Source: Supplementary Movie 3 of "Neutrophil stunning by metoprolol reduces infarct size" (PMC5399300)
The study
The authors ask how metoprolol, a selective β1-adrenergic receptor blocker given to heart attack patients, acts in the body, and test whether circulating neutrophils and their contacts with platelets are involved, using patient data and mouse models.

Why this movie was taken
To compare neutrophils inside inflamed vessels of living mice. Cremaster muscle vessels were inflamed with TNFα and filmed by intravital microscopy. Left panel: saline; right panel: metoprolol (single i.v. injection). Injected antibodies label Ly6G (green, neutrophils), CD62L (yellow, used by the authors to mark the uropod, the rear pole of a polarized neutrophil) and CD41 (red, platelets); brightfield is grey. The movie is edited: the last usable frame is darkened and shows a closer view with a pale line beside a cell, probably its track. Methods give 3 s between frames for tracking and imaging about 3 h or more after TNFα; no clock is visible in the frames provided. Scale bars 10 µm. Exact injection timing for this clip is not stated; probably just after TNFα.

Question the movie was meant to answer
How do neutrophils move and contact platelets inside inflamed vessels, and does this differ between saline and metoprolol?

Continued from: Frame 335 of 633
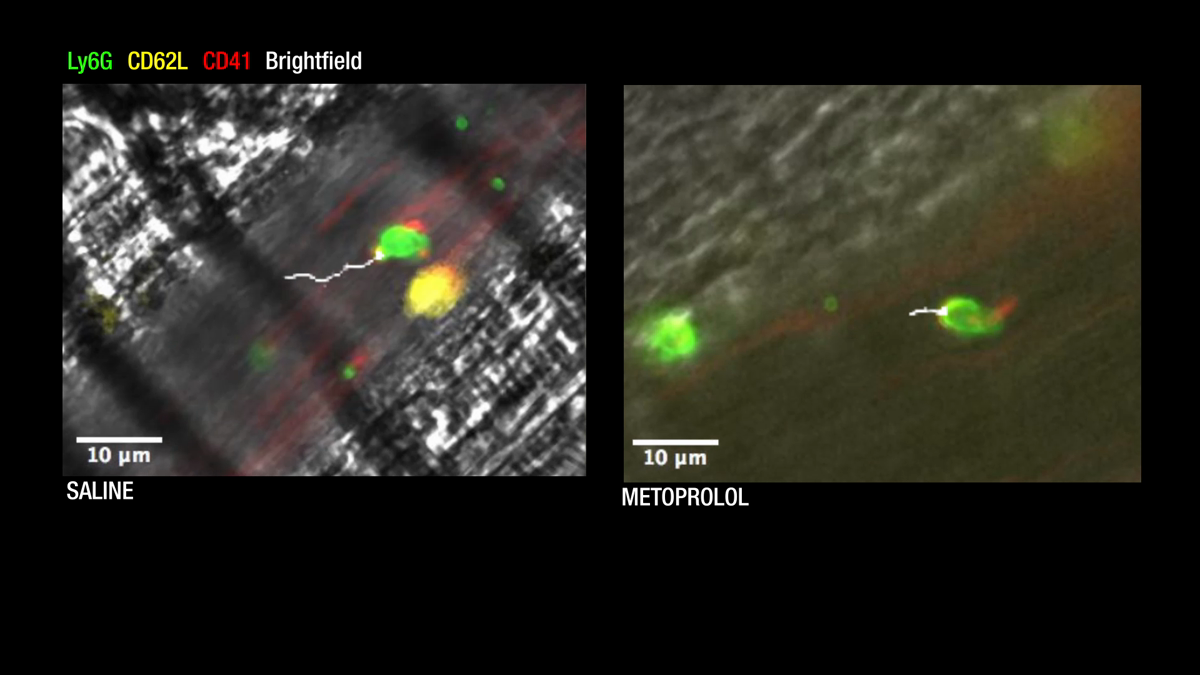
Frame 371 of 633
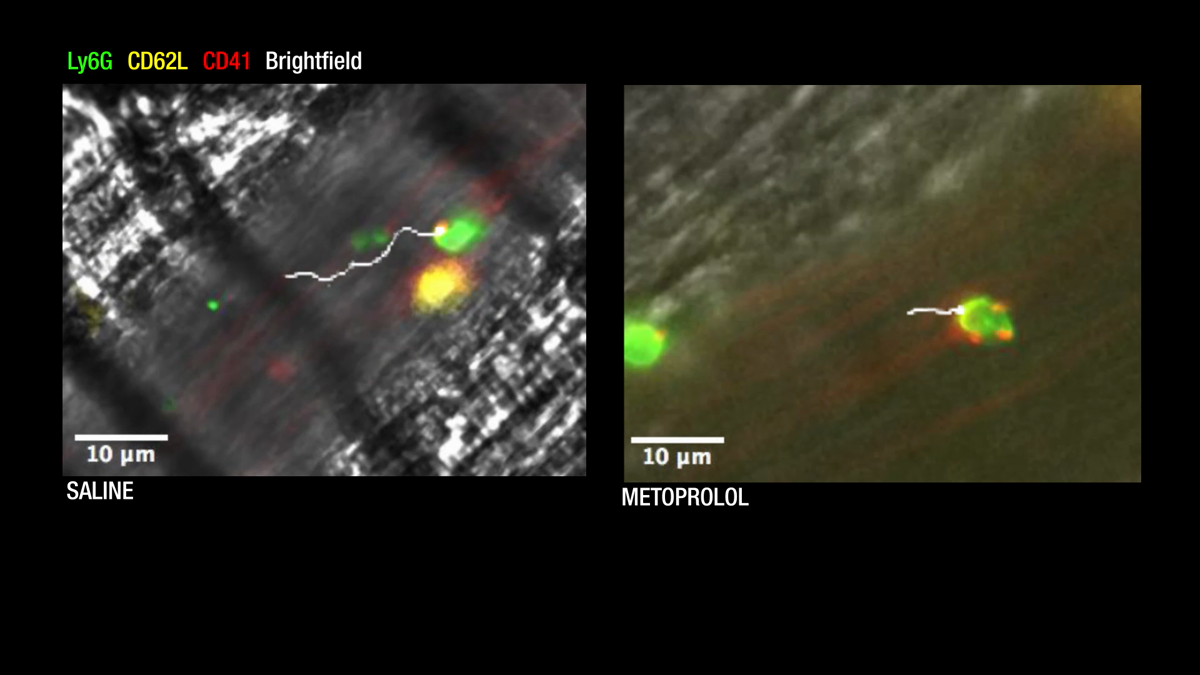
The saline neutrophil turns by repositioning its uropod and then crawls on with that pole trailing. Its rear first swings sideways while the body advances less, then follows the front past the attached CD62L-bright cell, covering about 6–7 µm of path in all. Myosin contraction at the rear probably gathers the cell behind a newly oriented front. CD41 initially wraps the rear and flank; the front and flank signal then disappears while a CD62L–CD41 spot stays at the uropod, as expected if platelets are held at that pole. Front and flank contacts therefore look shorter-lived here than the rear one.

The metoprolol neutrophil's rear advances only about 1.5–2 µm, yet its platelet contacts turn over. Its CD41 streamer shortens, a larger cluster builds at the front, and discrete spots finally remain around the front and sides as the cell grows rounder. Platelets are probably being captured, then partly lost or rearranged. This remains the same replayed pair of cells.

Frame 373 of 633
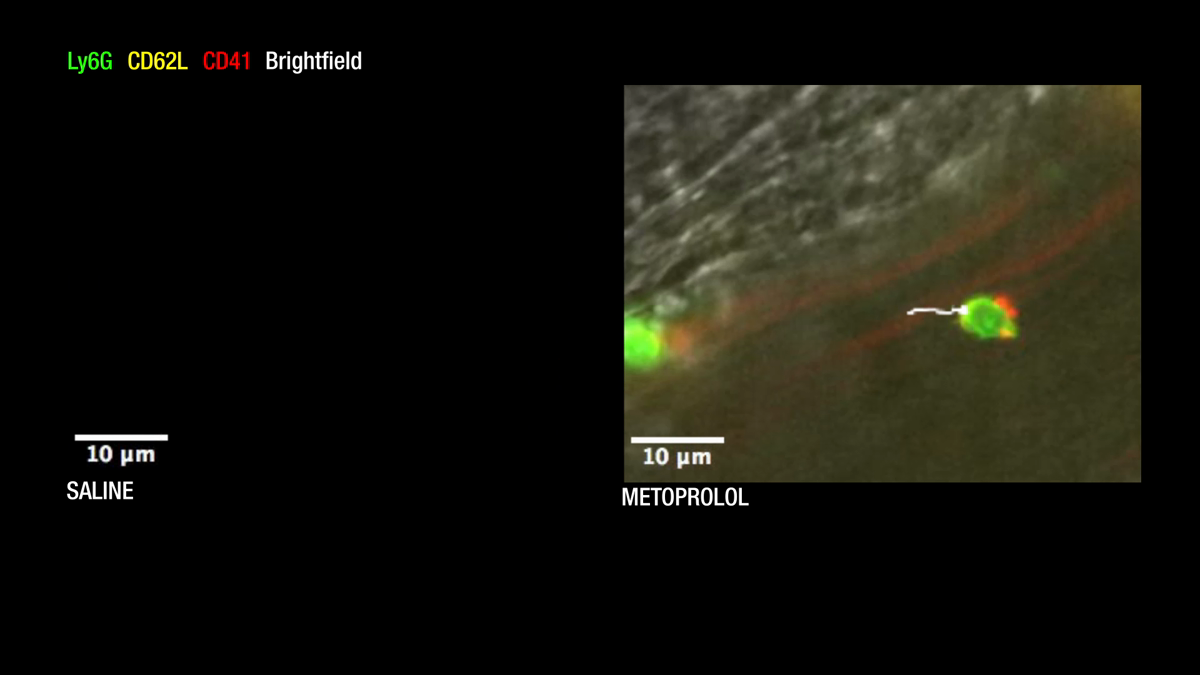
The metoprolol neutrophil stays attached and almost stationary while its platelet contacts rearrange again. Its rear advances by no more than a few tenths of a micrometre, but CD41, which was scattered as spots around the front and sides, is now concentrated along one front flank, with a small spot left at the front tip. Platelets have probably detached in places and been captured or shifted in others, although cell rotation could also move the spots. The CD62L rim at the rear is fainter, a change too brief to mean lost polarity.

CD41 also appears beside the firmly held wall neutrophil, perhaps a platelet touching it or passing by. Long curved CD41 streaks show platelets still flowing through the vessel.

The saline neutrophil has not detached: its whole vessel goes blank because that panel has been running a few images ahead throughout this pass and has reached its end, leaving about 18 µm of net travel. The metoprolol crawl at this moment does have a saline counterpart, shown earlier in the pass, so the two cells should be compared image for image rather than side by side here.

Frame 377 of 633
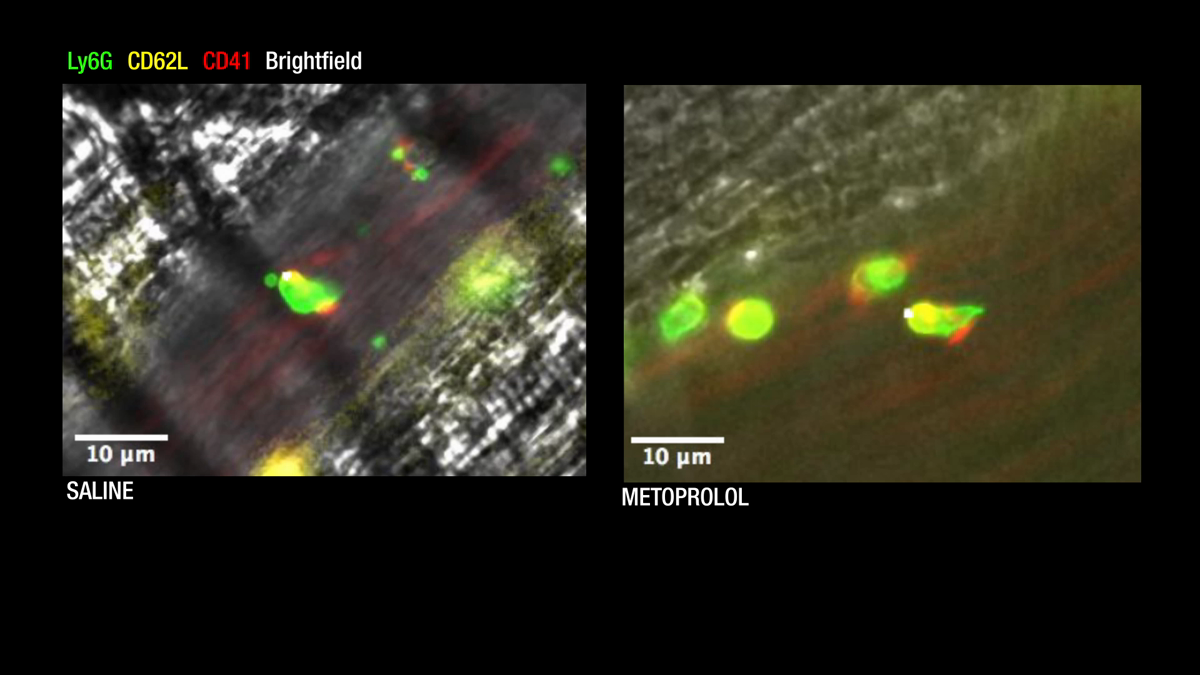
The neutrophils have not re-formed or jumped back. The clip restarts in both vessels with the tracks reset, so this is the same pair again, with no new recruitment; the two panels are back in step from here. The return does let the starting state of each cell be compared with where this pass left it.

The metoprolol neutrophil begins elongated, with CD62L filling its rear and CD41 along its front flank. This pass cut it off a few images before the end of its crawl, rounder, with only a faint CD62L rim but CD41 still at the front, about 6 µm from its start, while the saline cell was shown to its end at about 18 µm. Platelet contact thus persisted as the CD62L pole became less obvious, though rotation could hide that pole.

The saline neutrophil starts with CD41 mainly at its front, opposite the CD62L-rich uropod, but ended with CD41 at that pole. Platelets were therefore probably exchanged or carried rearward as it crawled.

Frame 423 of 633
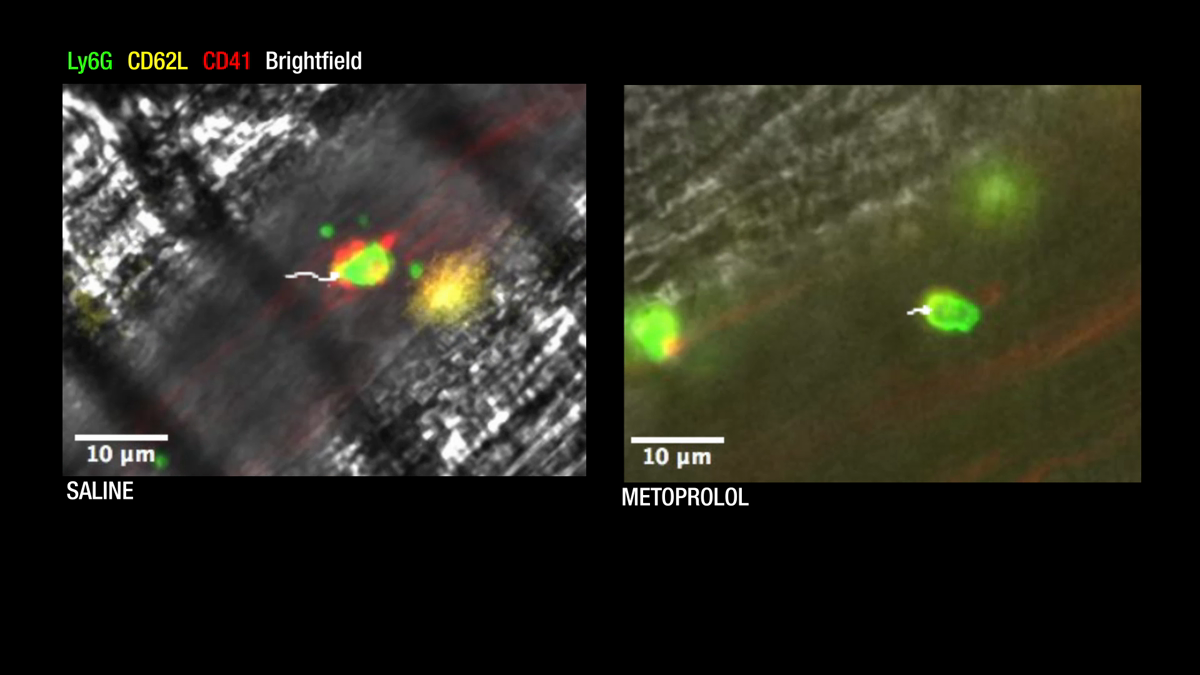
The saline neutrophil moves both ends forward, while the metoprolol neutrophil mainly pulls in its rear. In this replay, the saline cell's front gains roughly 7 µm and its rear 5–6 µm; the cell lengthens slightly, then its rear hurries up by about 2 µm near the end, fitting retraction after protrusion. The metoprolol rear advances only about 2 µm, late, and its front gains almost nothing, so the cell shortens from about 8 to 6 µm. Rear contraction can therefore occur here too; over this stretch it is front extension that is missing.

CD41 stays along the saline flank, then surrounds much of the cell, whereas the metoprolol cell's CD41 is drawn ahead as a streamer and lost, probably as flow pulls platelets away.

The rounded metoprolol neighbour hesitates, then rolls on at a steady 3–4 µm per image and defocuses, covering about 30 µm. In saline, the CD62L-bright, Ly6G-poor cell does the reverse: it travels about 28 µm along the wall and stops beside a defocused Ly6G-positive cell, which then fades from view, perhaps by leaving.

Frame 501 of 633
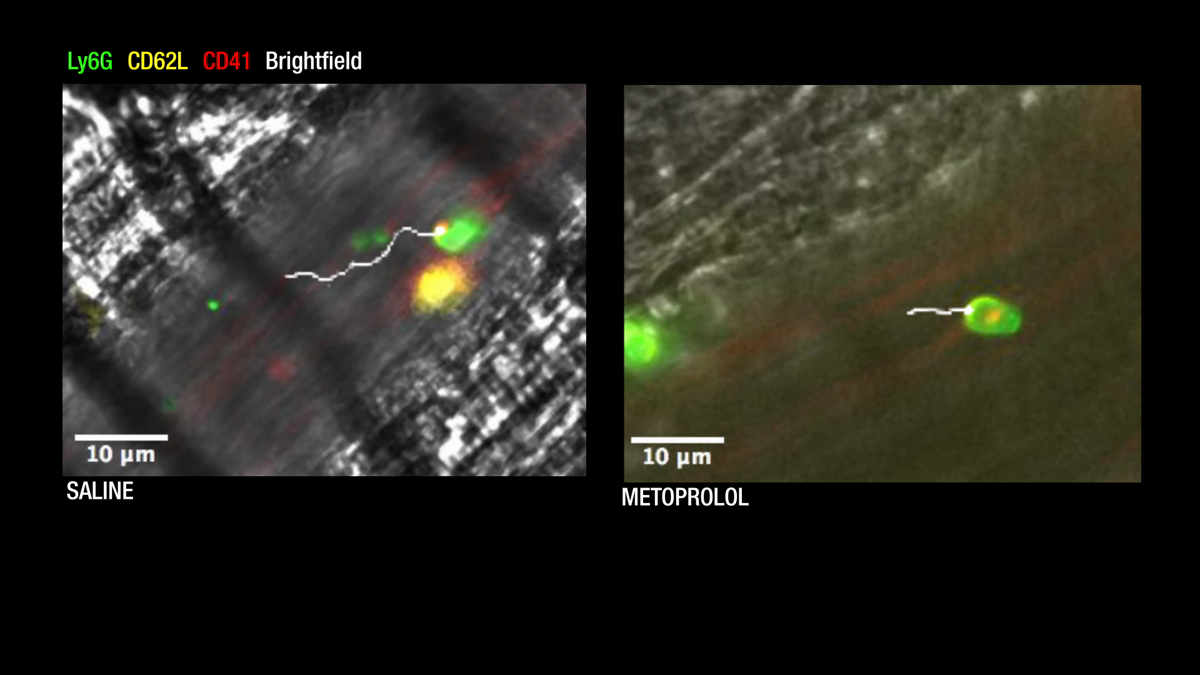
The neutrophils complete the same replayed crawl, and the metoprolol cell turns out to use the full step as well: its front extends about 2–3 µm early, the cell elongates, then its rear closes the gap. The front arrest of the preceding stretch was therefore temporary, and the crawling cycle looks slower rather than broken. Over the interval its rear gains about 4–5 µm, against about 12 µm net in saline.

The saline cell's CD41 passes from around the body to its front, then its sides, and finally remains only with CD62L at the uropod, so platelets are probably retained or captured there as others detach. The metoprolol cell swaps a front streamer for a cluster and then scattered spots, and in the last image CD41 lies as one central spot while the CD62L rim is still strongest at the rear. A platelet on the cell face toward the viewer would explain this, and the rear rim argues that the cell has not lost its polarity.

Some Ly6G-positive particles in saline carry CD41, suggesting platelet-bound neutrophil fragments.

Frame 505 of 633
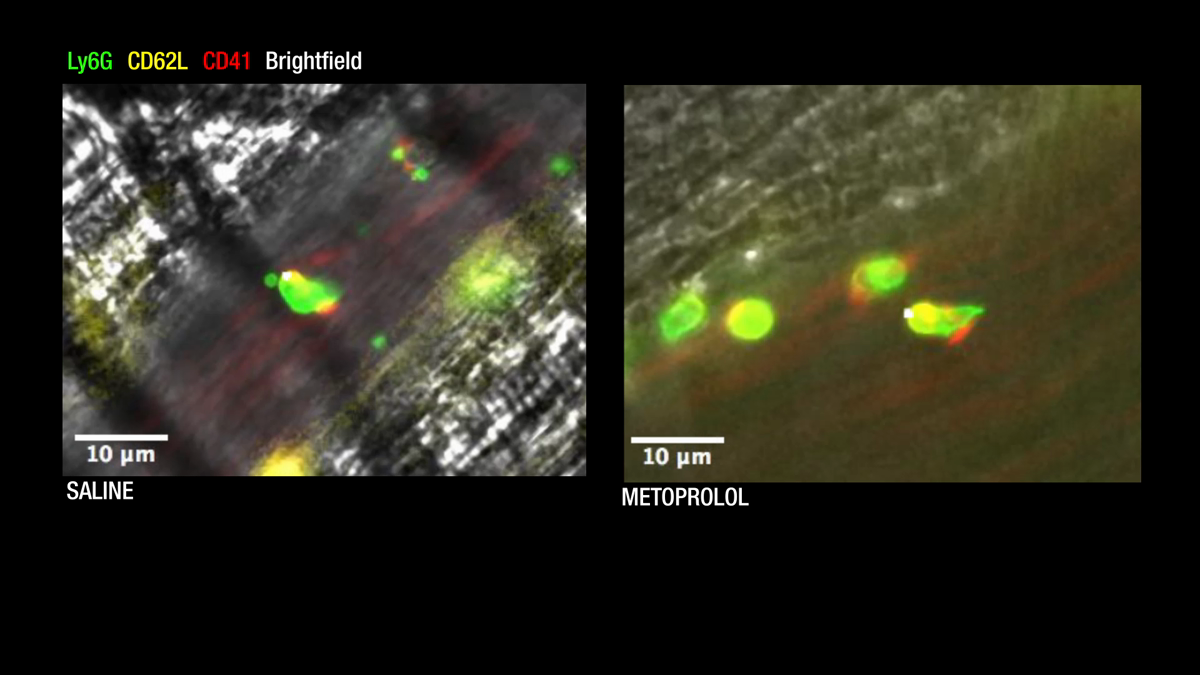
The neutrophils hold their final positions and then the clip restarts with the tracks reset, so no cell moved back or was newly recruited; this is the same pair again.

The return shows that both neutrophils end more compact than they began. The saline cell shortens from about 7 to 5.5 µm and the metoprolol cell from about 8 to 6 µm, while their rears travel about 18 and 6.5 µm. Because the fast crawler compacts too, probably just by being caught after its rear retracts, a rounder final shape under metoprolol is poor evidence for weakened polarity.

Ly6G-positive particles carrying CD41 are already present in saline at the start, so platelet binding to them need not have developed during the crawl. Another particle touches the tracked neutrophil's uropod without clear CD41; it could be a fragment of that cell, but an antibody aggregate is equally possible.

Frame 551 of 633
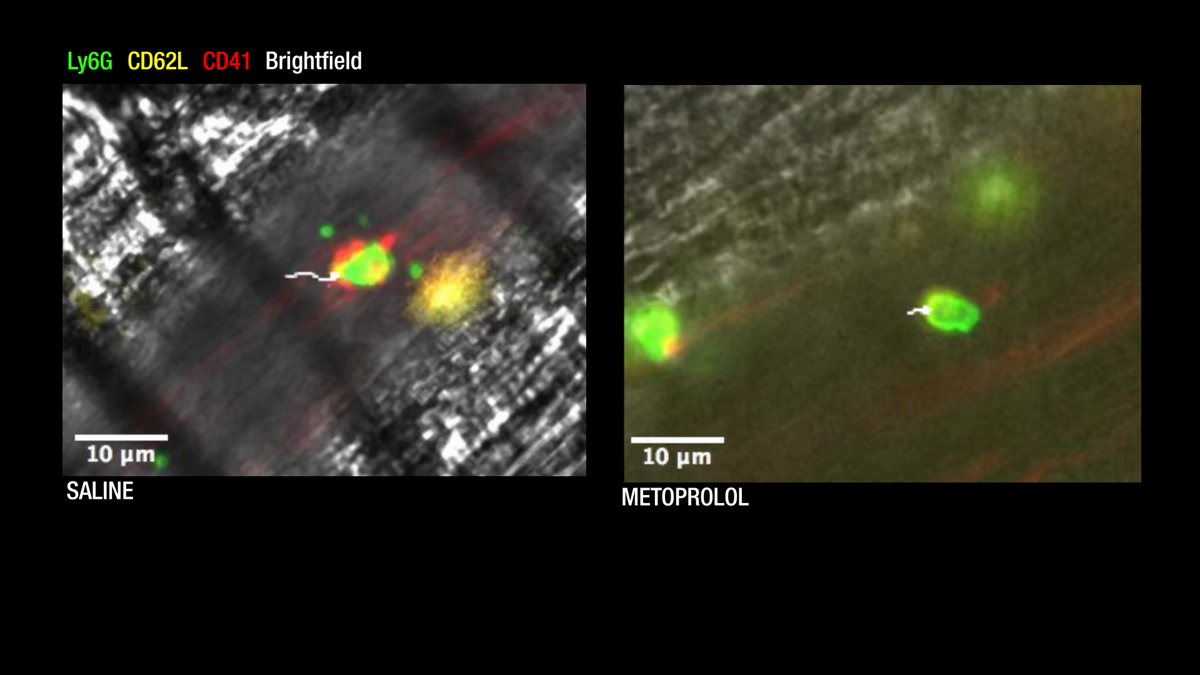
The two neutrophils repeat their early crawl, and rear movement shows no consistent relation to platelet contact. In saline, the rear advances about 5–6 µm, with a late jump as CD41 spreads from small flank and front spots to most of the cell. Under metoprolol, the rear barely moves at first, then gains about 2 µm as the CD41 streamer ahead of it is lost. Myosin-driven retraction can thus accompany platelet capture or loss; two cells cannot show whether contact regulates it.

The Ly6G-positive particle touching the saline uropod separates and drifts about 8 µm downstream, so it was at most briefly attached there. A second particle waits, moves quickly, then stalls beside the newly stopped CD62L-bright cell. These independent pauses probably reflect short-lived adhesion to endothelium or neighbouring cells. Neither particle's origin is resolved, and this remains a replay.

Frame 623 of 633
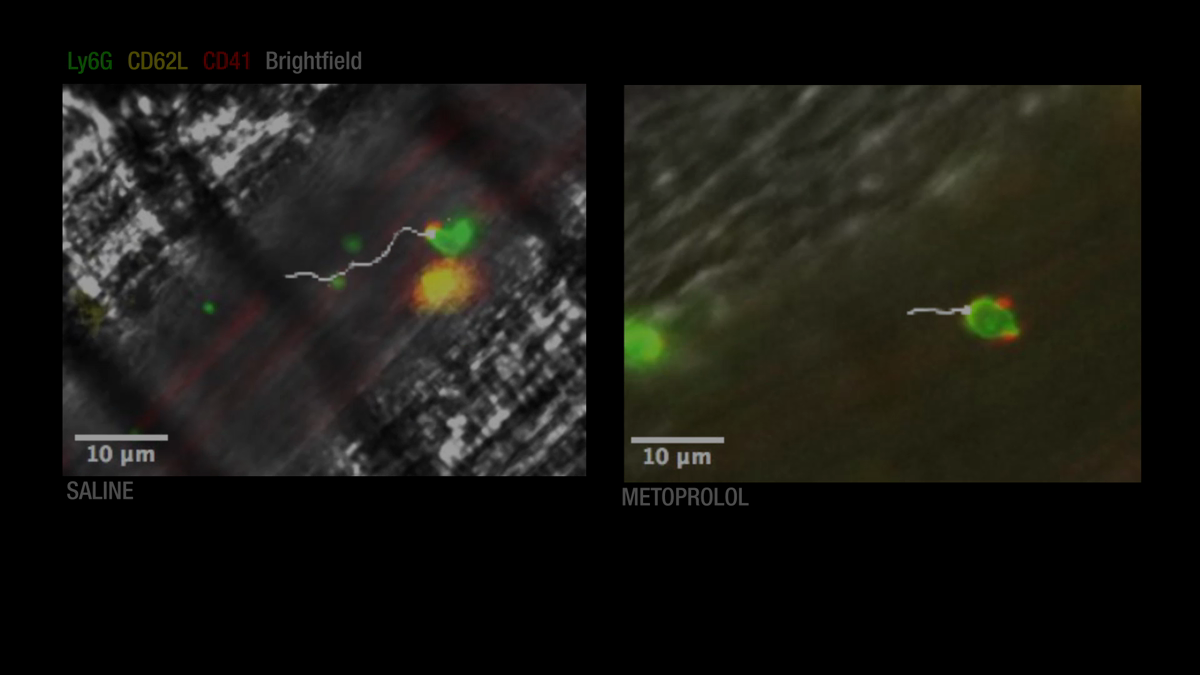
The saline neutrophil keeps platelet signal at its uropod as it crawls, while the metoprolol neutrophil shows it there only now and then. In this last replay of the same pair, the saline rear advances about 11 µm in alternating short and long steps, fitting repeated adhesion release and myosin-driven retraction. CD41 on its flanks and front comes and goes, but a CD62L–CD41 spot is at the rear in almost every image after the cell turns. Under metoprolol the rear gains about 4–5 µm; a CD41 cluster lies beside it early in a single image, which could be a platelet passing, while front contacts are repeatedly renewed. One cell each cannot make this a drug effect.

In saline, the attached CD62L-bright, Ly6G-poor cell grows more compact and gains CD41 at its edge, perhaps captured platelets, though focus or spectral overlap could contribute.

The rounded metoprolol neighbour slows markedly before leaving view, so it probably formed longer-lasting bonds rather than detaching into the flow. The final dimming is a fade-out.

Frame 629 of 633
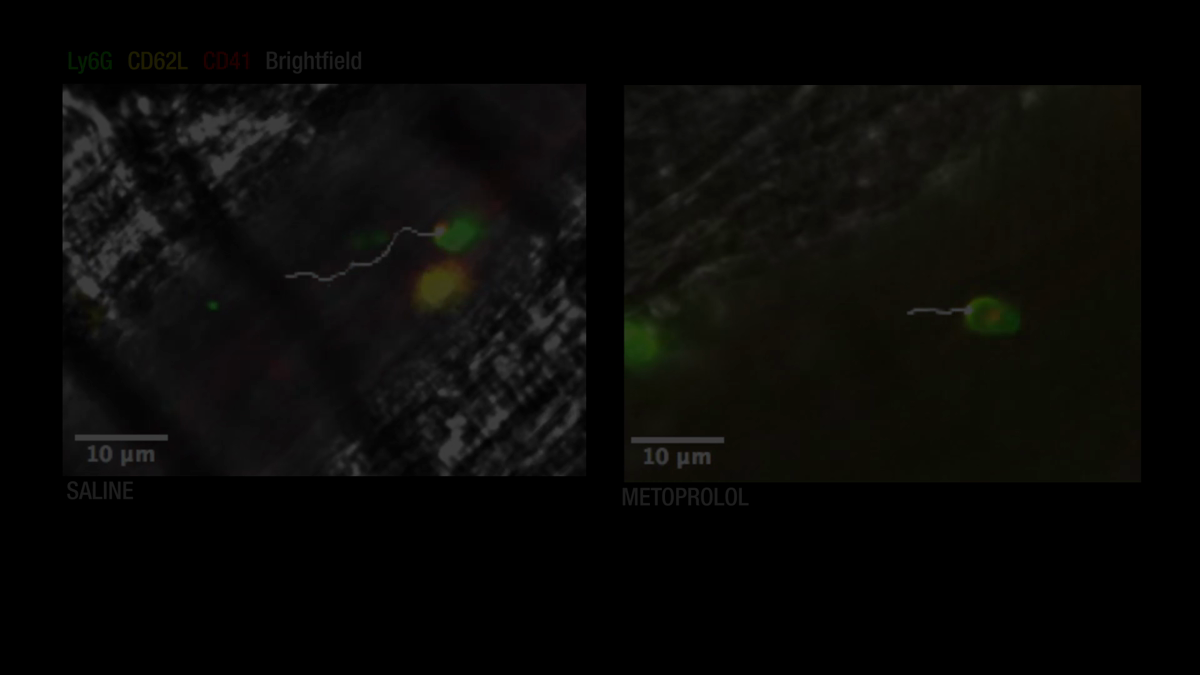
The saline neutrophil takes one more short step with platelet signal still at its uropod, while the metoprolol neutrophil stays anchored and its platelet contacts rearrange. The saline rear advances about 1 µm and its CD62L–CD41 spot moves with it, so that contact is carried along, as expected if PSGL-1 at the uropod holds platelet P-selectin. The metoprolol rear does not measurably move, but its two front CD41 spots become mainly one and then give way, quite abruptly, to a central spot. Front platelets probably detached, or the cell turned so that an attached platelet faced the viewer. The abrupt switch cannot separate these, and the same central spot at frame 501 was this replay, not independent support.

CD41 around the attached CD62L-bright cell shrinks back toward one side, so my frame 623 suggestion of captured platelets implies brief contact at most. The overall loss of signal is the fade-out, not detachment or reporter loss.

